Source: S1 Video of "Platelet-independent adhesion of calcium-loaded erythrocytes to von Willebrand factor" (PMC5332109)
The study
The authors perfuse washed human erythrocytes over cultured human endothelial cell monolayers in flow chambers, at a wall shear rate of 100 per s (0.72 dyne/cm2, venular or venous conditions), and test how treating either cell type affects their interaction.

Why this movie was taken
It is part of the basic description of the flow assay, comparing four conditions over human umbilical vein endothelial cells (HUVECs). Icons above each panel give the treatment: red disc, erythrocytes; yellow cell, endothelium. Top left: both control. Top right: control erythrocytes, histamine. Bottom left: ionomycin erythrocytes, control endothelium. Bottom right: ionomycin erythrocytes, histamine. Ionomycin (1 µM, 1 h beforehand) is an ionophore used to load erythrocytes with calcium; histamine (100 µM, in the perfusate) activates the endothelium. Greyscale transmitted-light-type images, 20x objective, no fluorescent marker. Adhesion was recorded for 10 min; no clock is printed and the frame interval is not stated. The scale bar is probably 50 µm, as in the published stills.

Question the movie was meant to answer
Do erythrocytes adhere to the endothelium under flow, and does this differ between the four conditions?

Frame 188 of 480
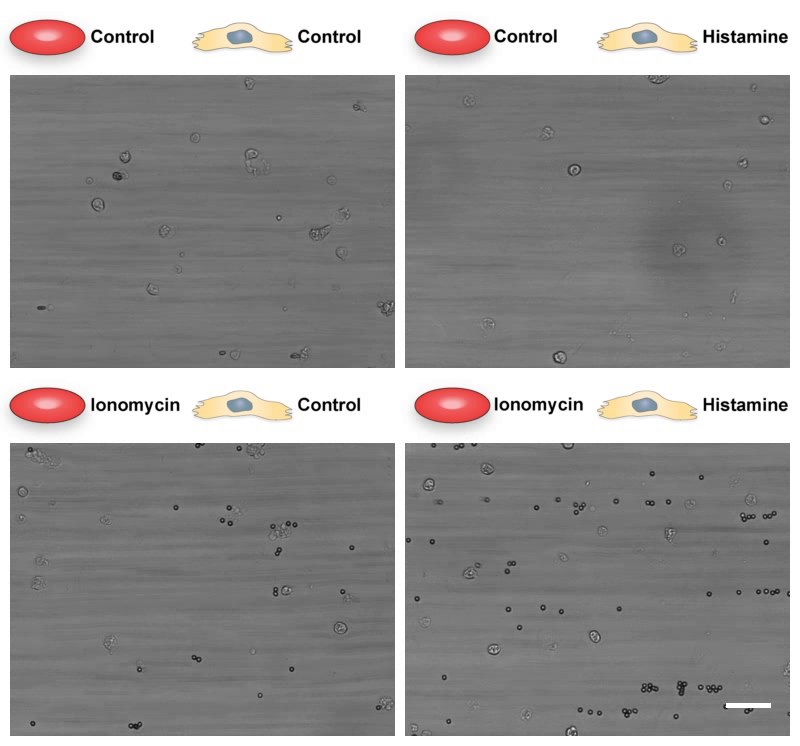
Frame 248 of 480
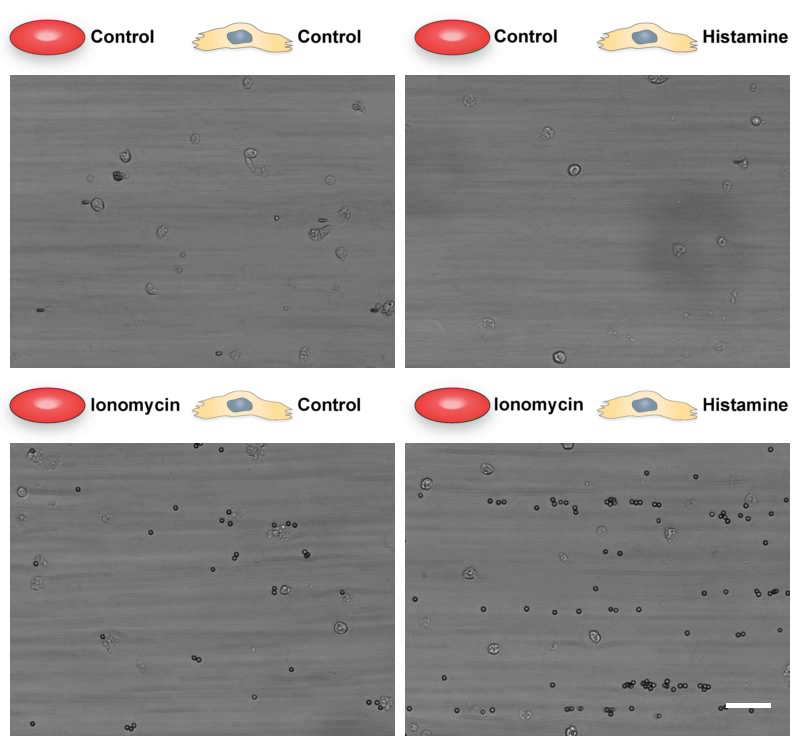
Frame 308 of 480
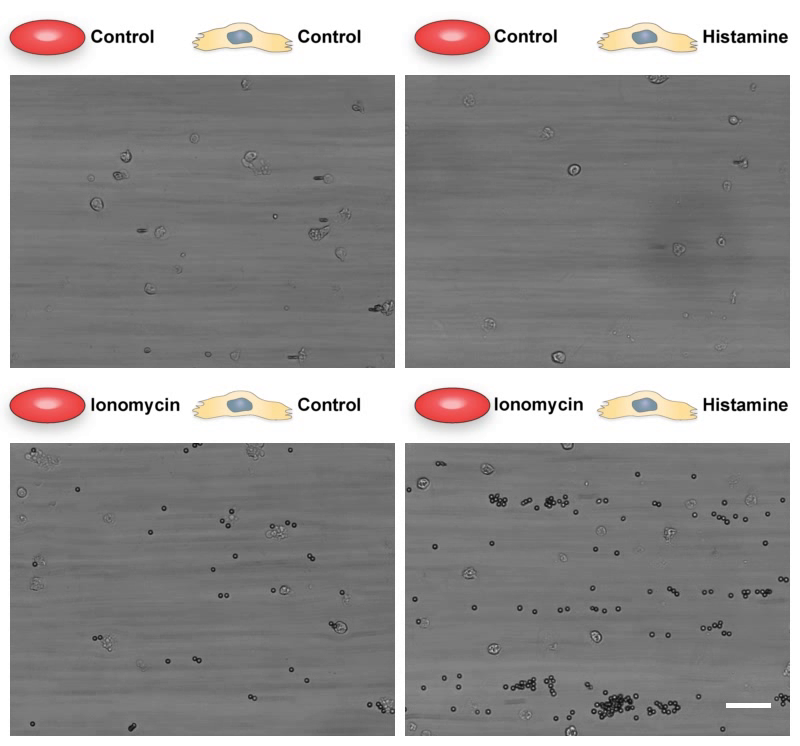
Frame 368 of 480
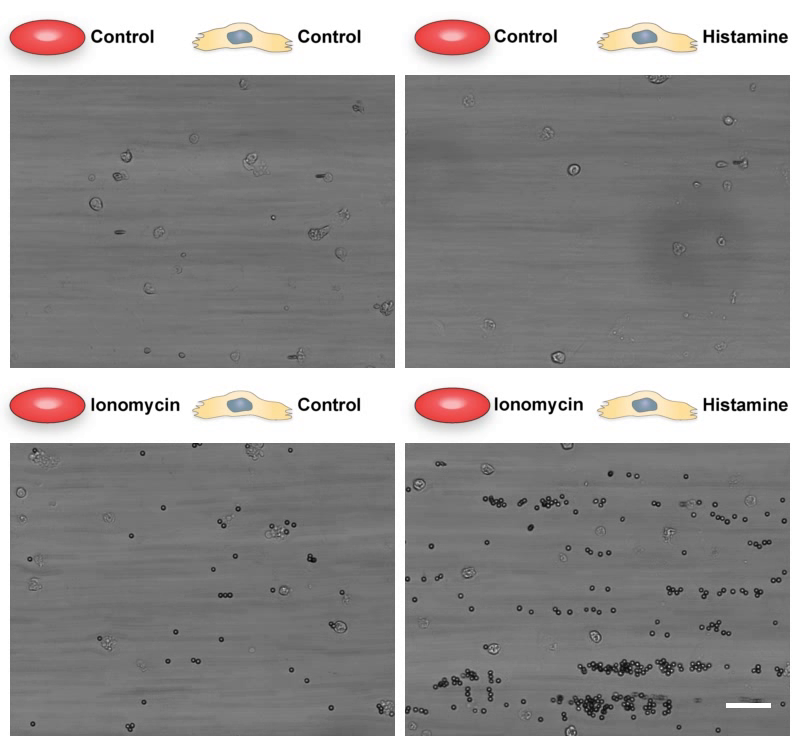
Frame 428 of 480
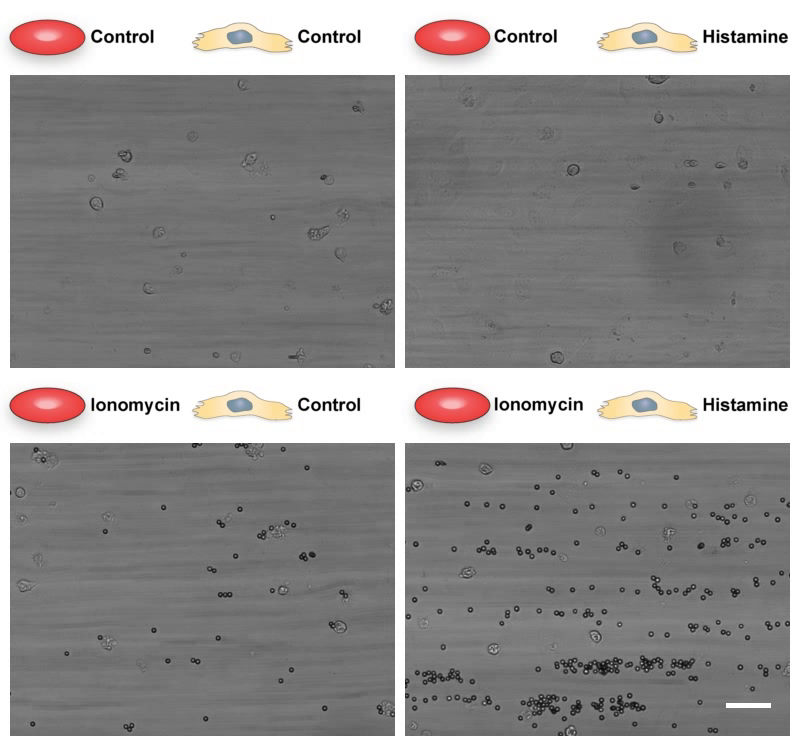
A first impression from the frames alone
Groups of dozens of cells arrive already assembled and re-arrest as a unit. In frames: one dense group appears between frames 274 and 288 and a second, about 150 µm long, between 329 and 343, the latter on a line that was nearly empty. Notes at finer spacing record them sweeping in, braking and sliding tens of micrometres before holding. Inference: they were released upstream and re-caught, either as phosphatidylserine-linked aggregates or as cells on a detached strand. This resembles a small embolus re-attaching in a venule, and it makes cell counts non-independent.

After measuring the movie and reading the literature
Strings of captured red cells slide downstream together
In one flow-chamber recording, two groups of roughly 30 and 50 calcium-loaded red blood cells swept into view already grouped, braked within seconds and stuck; the cause is untested, but the larger moved as a spaced train, as if strung on an unseen strand.

The cause is untested: VWF is unlabelled in this movie, upstream is unseen, and no single group was followed through release and lasting re-arrest (0 of 4 events). What is seen is the arrival.

Red cells loaded with calcium stick to VWF strands from histamine-stimulated endothelium, and the source paper counts them one by one. In one of four panels, two groups arrive ready-made. One lane is essentially empty at frame 333; a streaked band enters at 334 and by 338 it holds about 49 cell equivalents. An earlier group enters at 281, slows, slips and settles by about 292, adding 26-31. The rest of the panel is undisturbed. Across all lanes and panels these steps (+49.7, +22.5) stand far above the next, +6.9 in the same panel and +3.1 with ionomycin alone. Together they make about a quarter of the final load.

The second group moves as a train about 165 µm long, and a lone trailing cell follows it across a 9-12 µm gap through braking. Cells that travel together without touching need a linker; a VWF strand is the natural candidate, since cells line up on VWF strings and leave when these are cut. The first group is less clear: while entering, its pattern is no better matched than control lanes, and direct cell-cell adhesion may contribute. Only about 15% of such cells expose phosphatidylserine, which weakens but does not exclude ready-made aggregates.

Loaded tracks do come loose here. The top track slides about 70 µm in frames 371-380 with its load intact, and part of the first group peels off in 387-400. But neither settles for good: the first creeps out of view, and after the second the panel holds about 17 fewer equivalents. The paper also finds no significant loss over ten minutes of buffer, so large net loss is probably uncommon. A strand still tethered outside the field would look the same as a recaptured one.

The paper prints both settled groups and mentions aligned clusters and some detachment, not arrival as units. The nearest paper opened has VWF strands embolising intact and being trapped at bifurcations. What is left as new is the time-resolved arrival of two red-cell groups, in one field. Single-field counts here contain non-independent cells; fifteen-field averages soften that.

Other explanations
(a) Tethered strand running out of slack, never free: included above, about 30 of the 65 points. Braking and slight shortening fit; group 2 crossing at least about 108 px in one frame favours a free or very slack strand.
(b) Phosphatidylserine-linked aggregates made before or in the tubing: about 12%. For: ionomycin exposes PS, and one small clump assembles and rolls away in the ionomycin/control panel, frames 147-156; group 1 has a dense core. Against: only about 15% of ionomycin cells are annexin V positive (S2 Fig), group 2 has gaps, and no large group arrests in the ionomycin-only panel. Aggregates passing there without arresting cannot be excluded.
(c) VWF-erythrocyte aggregates formed in the bulk flow: about 15%. Untested.
(d) Other, such as a brief pump pulse releasing tracks: about 8%. Other lanes stay still.
(e) One-by-one binding in the field, or a splice: rejected for both arrivals.

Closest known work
Nearest opened: PMC4522708 (Zheng 2015, passages read). Many VWF strands 'appeared to have detached from the vessel wall and embolized as intact strands', some trapped at bifurcation crotches. Same: strand release and downstream trapping. Differs: platelet binding blocked, branched vessels, no red-cell trains followed through arrival and braking.
PMC6053440 (Nicolay 2018, passages read): stressed erythrocytes bind endothelial VWF as single cells or clusters, transiently or firmly. Differs: passages do not describe a cluster arriving as a unit; its movies were not viewed.
PMC12687593 (abstract only): simulated reversible VWF-platelet aggregates.
PMC11091309 (abstract only): proposes shear-dependent release of VWF from P-selectin anchors.
Left as new: the time-resolved arrival of 2 red-cell groups at 100 per s without added platelets.

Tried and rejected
Ring-template counter: found 11-14 cells in group 2, fails in dense groups; replaced by calibrated darkness. Splice, stage jump, duplicate frames: rejected at the events. One-by-one binding: rejected. Lasting re-arrest of a release seen in view: tested, not found (0 of 2). Rigid-unit motion of group 1 on entry: not demonstrated. S2 Video as a VWF-labelled test: no large event. Nine literature searches found no report of group re-arrest of erythrocytes, limited to open titles and abstracts.

